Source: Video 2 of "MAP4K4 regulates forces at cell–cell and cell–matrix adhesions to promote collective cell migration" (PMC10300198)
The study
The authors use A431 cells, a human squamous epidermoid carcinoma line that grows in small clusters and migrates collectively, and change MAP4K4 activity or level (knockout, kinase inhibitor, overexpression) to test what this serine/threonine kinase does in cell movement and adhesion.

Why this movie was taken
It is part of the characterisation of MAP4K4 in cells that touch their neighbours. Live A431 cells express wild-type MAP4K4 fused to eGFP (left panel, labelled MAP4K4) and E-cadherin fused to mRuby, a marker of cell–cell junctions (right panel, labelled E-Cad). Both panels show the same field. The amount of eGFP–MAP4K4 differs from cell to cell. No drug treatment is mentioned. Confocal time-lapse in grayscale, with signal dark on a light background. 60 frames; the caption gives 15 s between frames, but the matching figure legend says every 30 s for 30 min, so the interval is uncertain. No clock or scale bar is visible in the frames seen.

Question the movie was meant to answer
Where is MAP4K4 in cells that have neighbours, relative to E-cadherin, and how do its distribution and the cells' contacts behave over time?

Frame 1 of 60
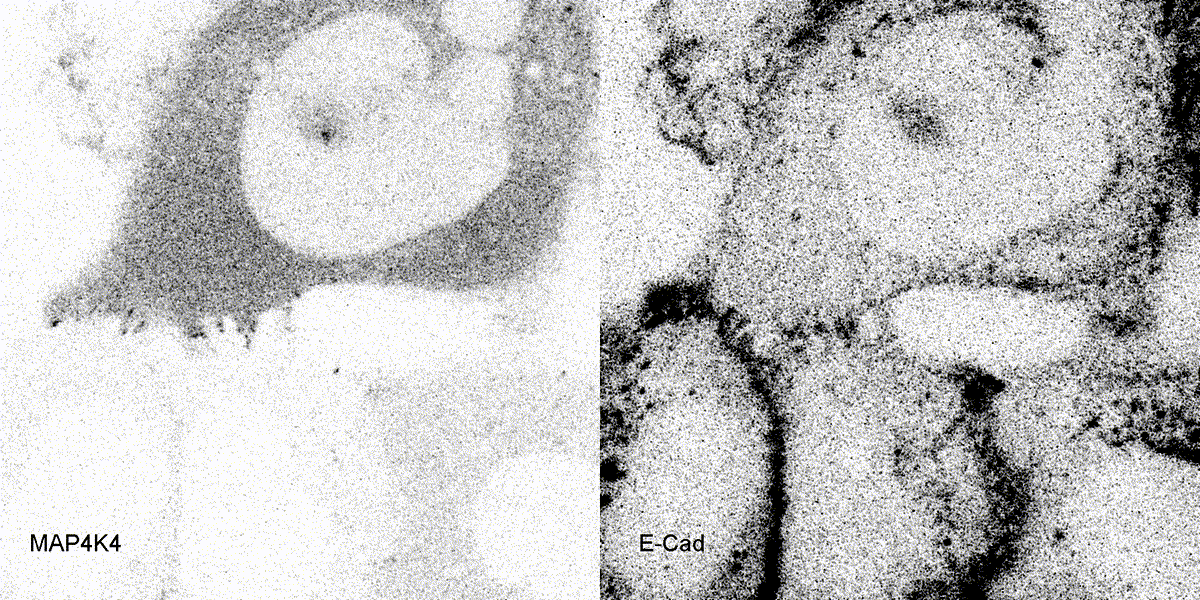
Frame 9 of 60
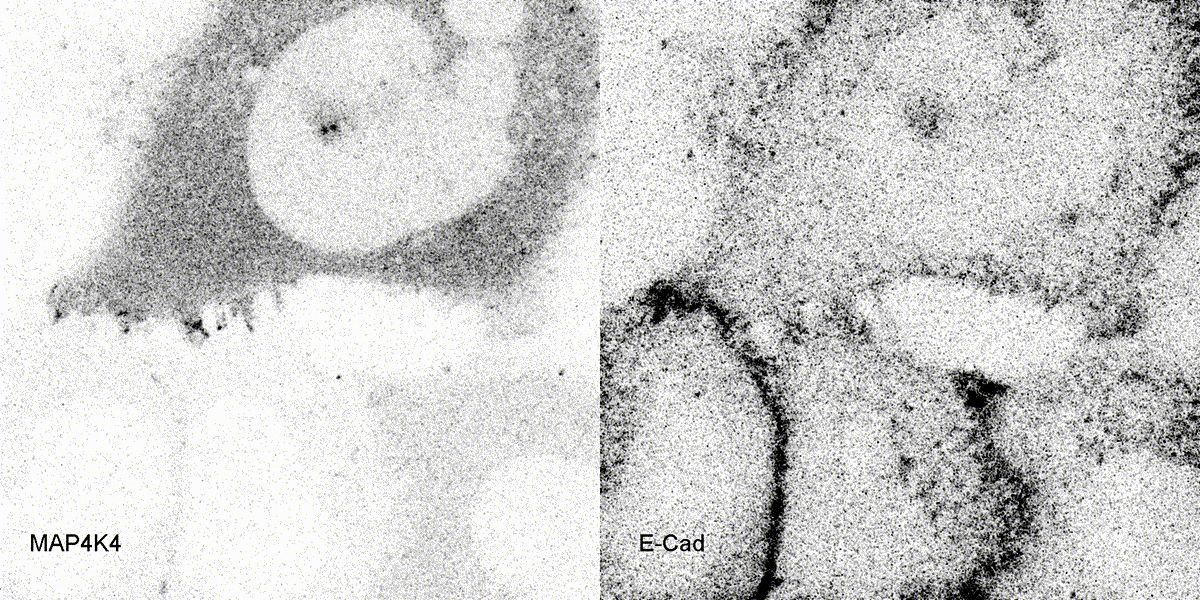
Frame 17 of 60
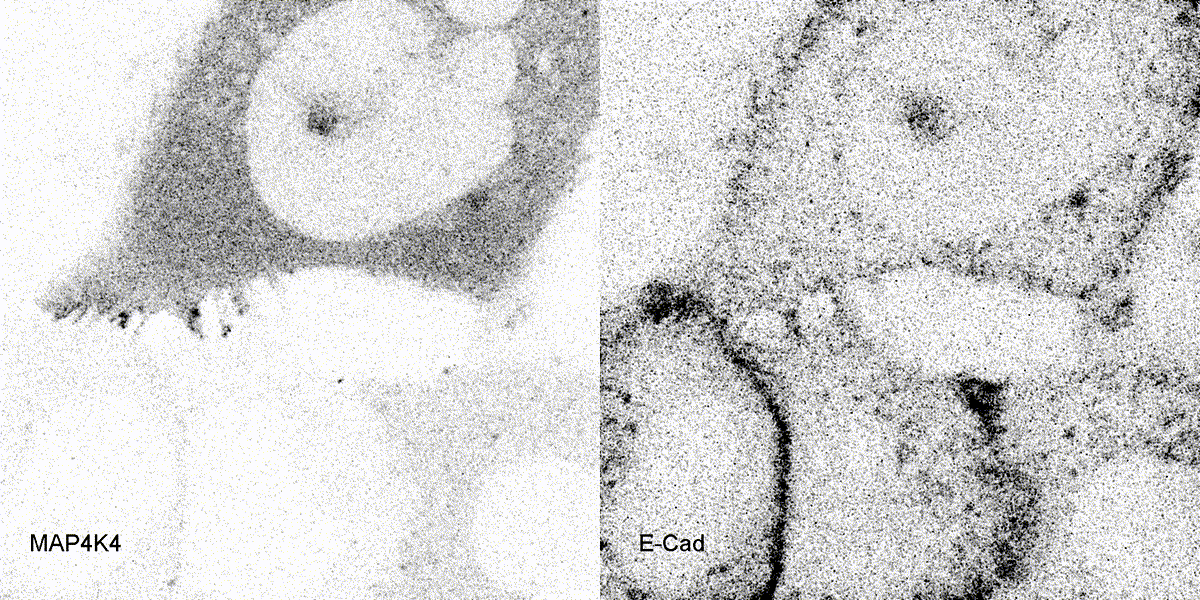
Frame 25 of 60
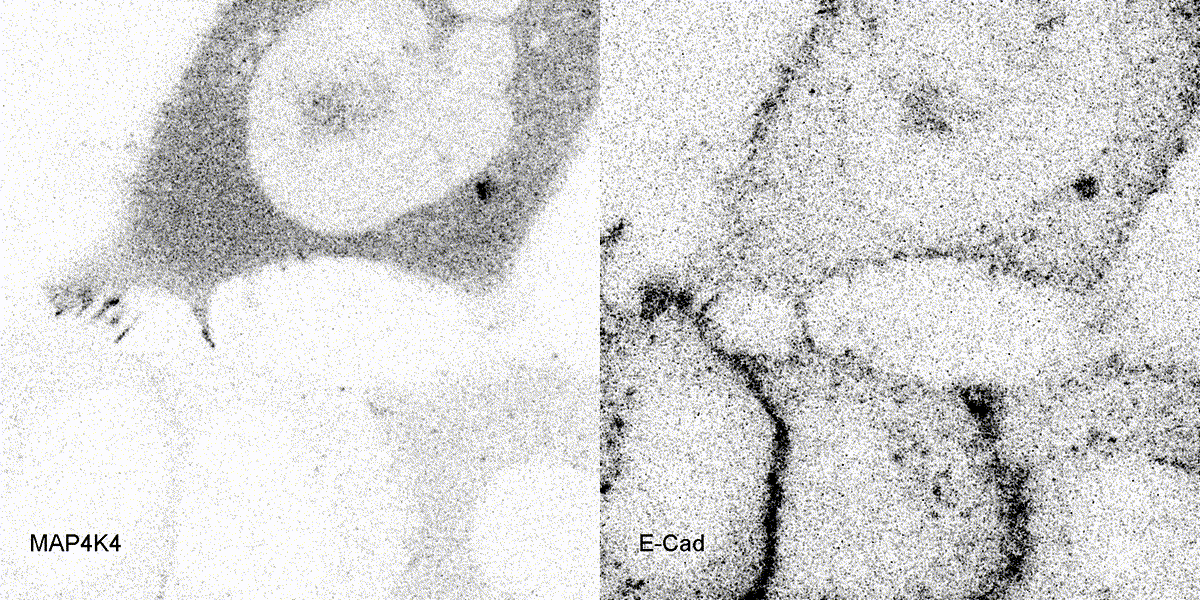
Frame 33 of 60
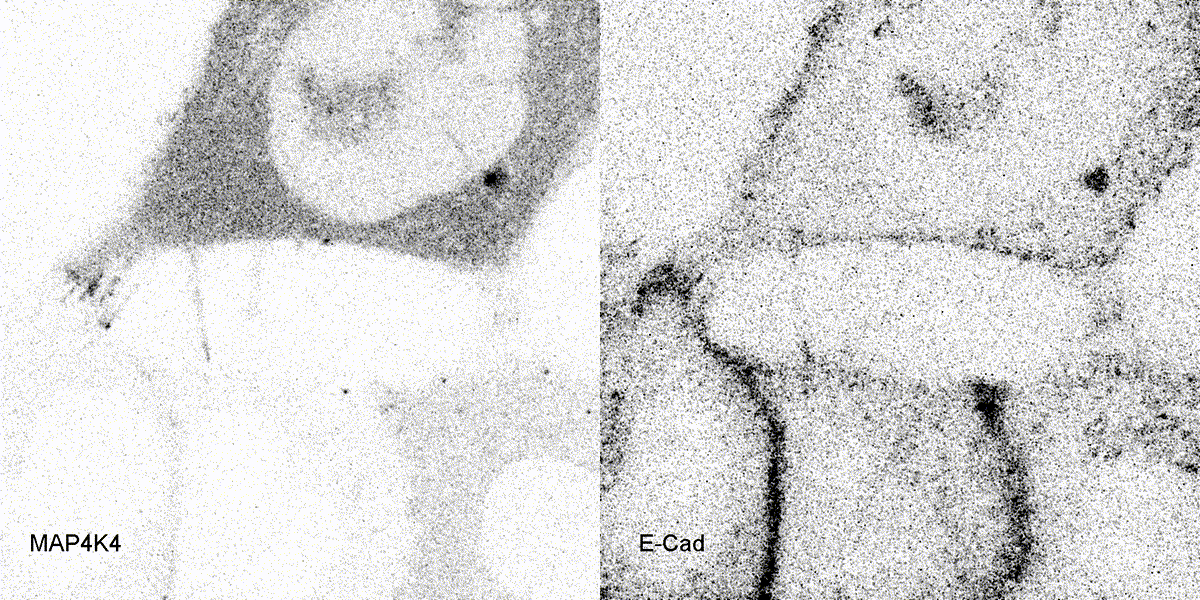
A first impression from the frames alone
The finger that gathers most MAP4K4 is the one that survives as the last strand. Seen: a MAP4K4 cluster builds on one central finger from about frames 6-9, is dense by frames 11-17, and the same site becomes the tapered strand (frames 21-27) and then the thread (frames 28-33). Neighbouring fingers with weaker spots are gone by frames 21-22. The left corner, the other MAP4K4-rich site, also outlasts them. Inference: MAP4K4 may accumulate where load is carried, before failure, and mark surviving rather than failing attachments. It could arrive by tension-dependent recruitment or as a response that later releases the site. Caveat: the largest finger may simply hold most material and also be strongest, and only one border was seen.

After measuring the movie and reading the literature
MAP4K4-rich attachments outlast poorer ones on one border
On one border of one cancer cell pulling off its neighbours, the three attachment sites rich in the kinase MAP4K4 outlasted two poorer ones in focus, but early amount did not cleanly predict this, the second movie did not repeat it, and force was never measured.

The tests this idea needs, a tension readout, a membrane or cytosolic marker and kinase-dead MAP4K4 in the same assay, do not exist in these movies. The one repeat that could be tried, Video 3, did not support it. What follows is therefore a description of five sites on one border of one cell.

As the MAP4K4-rich A431 cell retracts, its lower border is drawn into fingers. On the left-most central finger MAP4K4 climbs from about 1.9 to 2.5 times cytosol by frames 15-17, against a cytosolic null of at most 1.47. That site becomes a tapered strand and then a thread lost at about frames 38-39. Two other rich sites, left of it and at the corner, also outlast two poorer fingers that leave focus by about frame 21. The reader's ordering holds in focus: three of three richer sites against two of two poorer ones.

Several measurements go against a simple rule. One poorer finger started nearly as rich and had a bright tip just before it vanished. A faint strand close to the other persisted in blurred form, and then appeared sharp and bright as it retracted, about when the favoured strand was lost; its identity is inferred. In the favoured finger the dense cluster spreads out in frames 18-22, before a new spot forms at the strand tip. Total signal stays steady in frames 18-20, so protein is redistributed rather than lost, and the left site does not do this. In Video 3 the side with more dense signal early was lost first, though saturation and possible movement of signal limit that test.

Size does not settle the matter. The favoured finger is about three times wider than one neighbour, but the other is nearly as wide and is not enriched. E-cadherin stays at the favoured site and falls at both neighbours before they are lost, yet one neighbour holds E-cadherin to frame 14 without MAP4K4 enrichment, and the channel is noisy.

The best reading is that MAP4K4 is recruited to, or kept at, attachments that still adhere. Whether it responds to load, strengthens or weakens them is untested. The paper's Fig 6A already marks this finger as accumulation, Fig 5 and Fig S6 show MAP4K4 at junctions and retraction fibres, and its Discussion suggests mechanically driven Rap2 recruitment. It follows no single fingers, and the authors told reviewers that recruitment could not be precisely quantified. E-cadherin-anchored tethers are known in 4T1 cells. What is new is modest: site-by-site timing on one border.

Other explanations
(a) Tension-dependent recruitment. About 20%. For: C rises 2.0 to 2.5 while D weakens; L2 rises to 2.6 and keeps its signal as it is stretched. Against: C falls to 1.3 while being drawn out. Needs a tension sensor or strand cutting; cannot be run here.

(b) Size alone: the biggest finger holds most and lasts longest. About 10%, lowered from my first version. For: C is about 3 times wider than D. Against: E is nearly as wide as C, is not enriched and left focus early; C's peak of 2.5 x cytosol exceeds what filled volume can give.

(c) Folding, recoil or focus. About 10%. For: the right strand jumps from faint to 217 in one frame. Against: C builds over about 10 frames; L2 is steady while C changes. A local height change at C is not excluded. Needs a membrane marker and z-stacks.

(d) MAP4K4 weakens the site it sits on (the authors' direction). About 10%. For: bright D tip before loss; Video 3 blob at the contact that breaks. Against a simple form: the richest sites last longest in Video 2. Needs kinase-dead MAP4K4 or an inhibitor in this assay.

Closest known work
Nearest: PMC10300198 (opened; source). Same movie and same accumulation at detaching contacts, with arrows on this finger. Left as new: per-site ratios over time, order of loss, spreading of the dense cluster at C but not at L2, and a non-repeat in Video 3.

PMC5862898 (opened): tethers between separating 4T1 cells are anchored at E-cadherin-rich sites and need E-cadherin. Differs: no MAP4K4 in the passages read.

PMC4661603 (opened): VASP, zyxin and TES enriched at tension-bearing punctate junctions. Differs: endothelial, no MAP4K4 in the passages read.

PMC3585282 (opened): depleting MAP4K4 or Rap2 raises endothelial barrier resistance. Differs: knockdown and impedance, no localisation over time in the passages read.

Ten searches gave no paper on MAP4K4 level against strand survival, judged from titles and openings.

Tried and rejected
My own first headline, that the cluster melts before a finger becomes a thread: narrowed, because L2 does not do it (1 of 2). Size as the main cause: lowered, because E is nearly as wide as C. Release as loss of protein: rejected for frames 18-20, total box signal is steady. Single-disc E-cadherin as evidence: weakened by its own null. Automatic spot tracking: too many cytosolic-noise tracks. Following each left strand: strands merge. Brightness ranking in Video 3: saturated.

